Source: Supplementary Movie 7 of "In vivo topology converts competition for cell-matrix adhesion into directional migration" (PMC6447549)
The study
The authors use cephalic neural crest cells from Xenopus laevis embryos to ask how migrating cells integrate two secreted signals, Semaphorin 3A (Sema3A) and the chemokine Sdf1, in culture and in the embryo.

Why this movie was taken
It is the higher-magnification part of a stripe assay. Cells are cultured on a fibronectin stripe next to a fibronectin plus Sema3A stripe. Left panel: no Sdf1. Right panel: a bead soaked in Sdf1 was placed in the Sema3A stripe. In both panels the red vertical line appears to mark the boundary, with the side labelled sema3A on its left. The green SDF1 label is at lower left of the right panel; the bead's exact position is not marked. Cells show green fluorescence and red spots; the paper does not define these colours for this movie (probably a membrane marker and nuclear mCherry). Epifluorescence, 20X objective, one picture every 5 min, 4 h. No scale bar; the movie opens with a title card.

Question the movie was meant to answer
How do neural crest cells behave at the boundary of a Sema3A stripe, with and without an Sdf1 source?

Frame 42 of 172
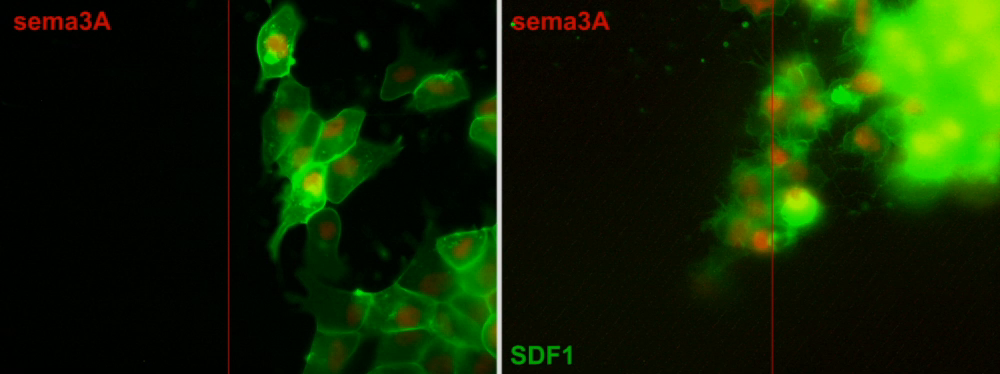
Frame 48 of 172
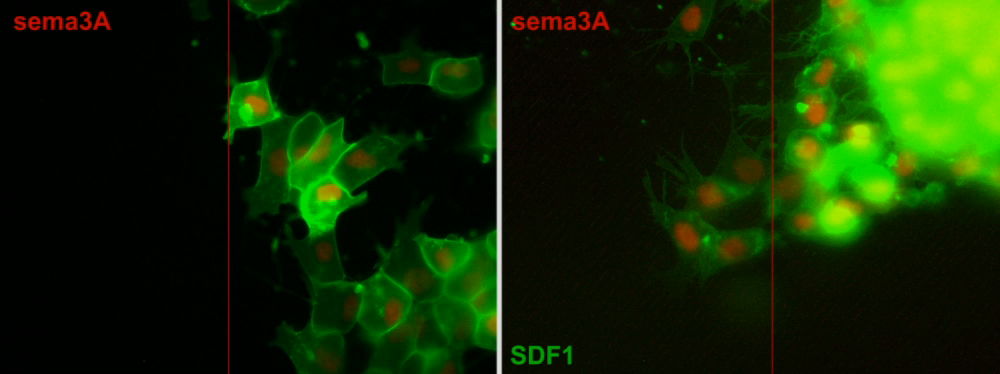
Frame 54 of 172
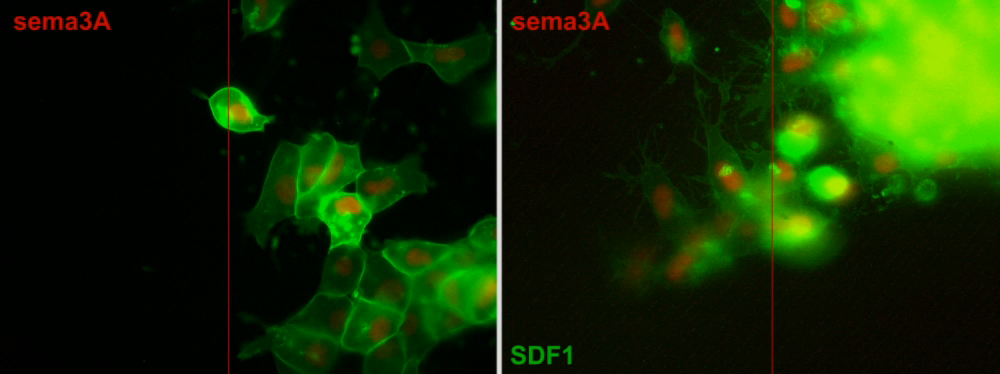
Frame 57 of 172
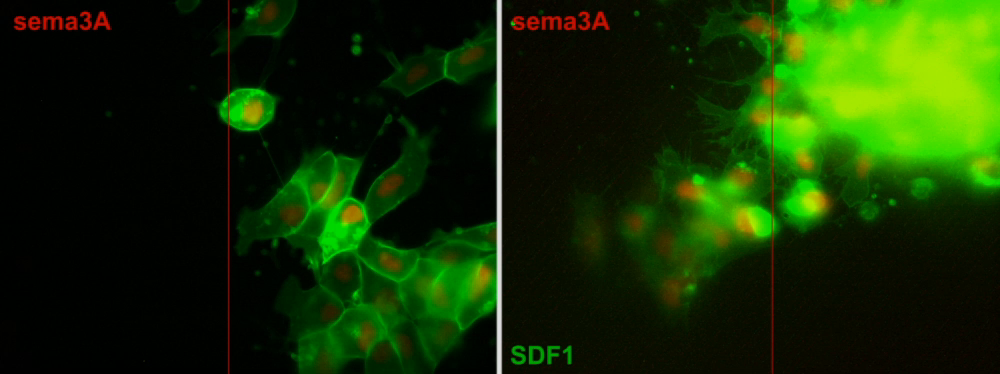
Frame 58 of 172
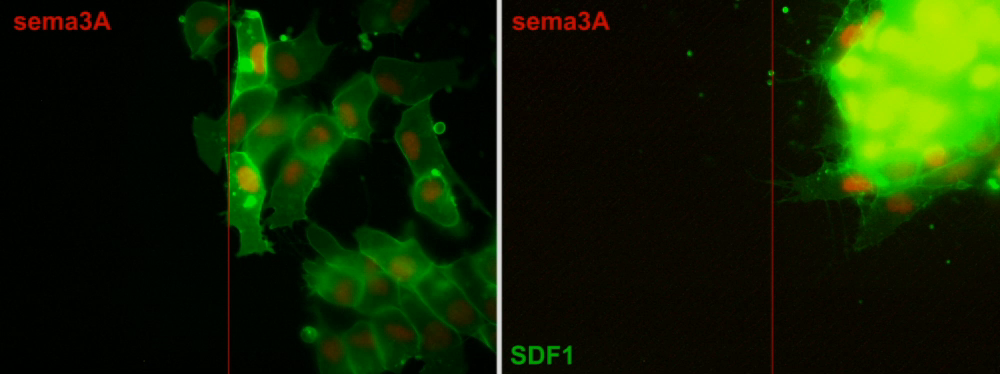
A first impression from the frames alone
Crest enters Sema3A ground while visible fibronectin ground beside the explant stays almost empty. Seen: after the field is repositioned, a broad cell-free area lies below the explant on the fibronectin side. By frames 54-57 it holds only a few rim nuclei and membrane fragments hugging the margin, whereas about ten nuclei lie beyond the line; the replay shows the same (frames 100-113). Known: contact inhibition and crowding drive crest into any free adhesive space, and Sema3A alone should make the fibronectin side the easier choice. Inference: undirected dispersal, which my notes kept open, predicts at least equal spreading into this space. The asymmetry favours an attractive or locally permissive bias toward the Sema3A side with the bead. The summary did not use this internal control. Caveats: one field, an unmarked bead, unverified fibronectin coating there, and most of the explant's perimeter is out of view.

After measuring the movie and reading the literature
Empty ground beside the explant: possibly assay grease
In the movie with the attractant bead, neural crest cells do spread onto the repellent side while the ground below the explant stays bare, but that bare strip may well be where the grease that holds such beads lies, so it cannot serve as an internal control.

What cannot be shown comes first: Movie 7 is fluorescence only, so neither fibronectin, grease nor the bead can be seen in it, and there is one explant with Sdf1.

The observation holds. After the field is moved, neural crest cells spread over the Sema3A side, from no nuclei left of the drawn line at frame 30 to eleven at frame 57, while the ground below the explant on the other side ends with none. The neighbouring culture without Sdf1 ends with 0 of 22 nuclei beyond its line. Frames 58 on are essentially replays. A spot fixed to the dish shows one jump of about 33 and 130 pixels. The red line was not carried along, so it may be off by 33 pixels, yet cells travelled well beyond either position.

The inference fails at the word "fibronectin". In dish coordinates the lower edge advanced about 50 pixels before the jump and then nearly stopped, while the left front went on for 190 pixels. Some cells along that edge look rounded and blurred, and one beyond it fades into a blob. The edge is not a clean straight line, and focus scores do not settle the blur.

A known part of the assay could cause this. Beads are fixed by pushing them into the border of a silicone grease line laid inside the fibronectin area (PMC2913244). The paper says the Movie 6 beads were fixed with silicone grease, and all three Movie 6 panels show a dark band beside the bead, as does Supplementary Fig. 4b. Turned by 180 degrees, these have Movie 7's layout. In two of three panels the cells on the fibronectin side end at a grease edge: at the band in panel 2, and at a thin line just past it in panel 3. In panel 1 cells pass the band, so the band itself is not always a barrier. I put grease in Movie 7 at about 60 percent; a missing coating or true preference remains possible.

Fibronectin is not avoided in general: in Movie 5 it is well populated in three of three Sdf1 panels. If the bead lies at lower left, moving down along fibronectin also approaches it, so attraction alone does not predict empty ground there. Late in Movie 5 scattered cells lie beyond the line even without Sdf1.

Entry onto Sema3A ground near Sdf1 is the paper's own result. The bare zone adds no independent support. A transmitted-light image of this field would settle it.

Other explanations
(a) Local Sdf1 attraction makes cells choose Sema3A ground over equally available fibronectin (first reader): about 20%. FOR: beads attract crest (PMC2913244, this paper); 0 of 22 nuclei are beyond the line at the end without Sdf1 against 11 with it (one explant each). AGAINST: if the bead lies at lower left, as the label suggests, moving down along fibronectin also approaches it, so attraction alone does not predict a near-stop there; the lower front had advanced earlier. Attraction may drive entry without making the bare zone a valid control.
(b) Poor or absent fibronectin below: about 13%. FOR: not stained; gives the same asymmetry. AGAINST: does not readily explain the blurred cells.
(c) Undirected dispersal, with drift, exposure or display effects: about 7%. AGAINST: the static spot excludes drift after the jump; dim cells would be seen against a background of 8-12 grey levels, as they are on the left. FOR: late in Movie 5 scattered single cells lie beyond the line in no-bead and PBS panels too.
The PBS-bead and bead-on-fibronectin tests at this magnification do not exist in the movies and cannot be run.

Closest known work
Nearest: PMC6447549 (source, opened): same assay and same entry onto Sema3A ground near an Sdf1 bead; it does not use the bare zone as a control. PMC2913244 (Theveneau 2010, opened in passages): crest attracted to grease-fixed Sdf1 beads, radial spread with PBS beads; gives the grease layout; no Sema3A stripe in the passages read. PMC8714065 (Piezo1 and semaphorins, opened in passages): invasion at Sema boundaries; no Sdf1-bead stripe comparison in those passages. PMC12822358 and PMC10896796 (search only): collective chemotaxis to Sdf1. Left as new: nothing biological, only a caution about reading the bare zone.

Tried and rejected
1. Raised lower-left background after frame 30 (11-12 versus 7 grey levels) as grease: rejected. At matched dish points clear of the label it was absent before the jump (7.7-7.9 before, 9.4-10.3 after), so it depends on field position.
2. Lower edge as a fixed straight line: not supported (tilt -3 to -29 degrees).
3. Relative-gradient focus score: weak (about 0.09 to 0.07) and a Sema-side cell scored 0.056. An edge-softness measure also gave no increase after the jump except in the last frames. The blur claim rests on the images.
4. Brightness-gain count on Movie 5's Sema side: unreliable; late frames gave 941-2327 px in some no-bead and PBS panels; frames inspected instead.
5. Static texture past the band in Movie 6 panels 2 and 3: unreliable (0.53-0.73 at the start); replaced by change from frame 20, which includes some droplet change in panel 2.
6. Full-field phase correlation as drift after frame 30: cell movement dominates it; the static spot was used.

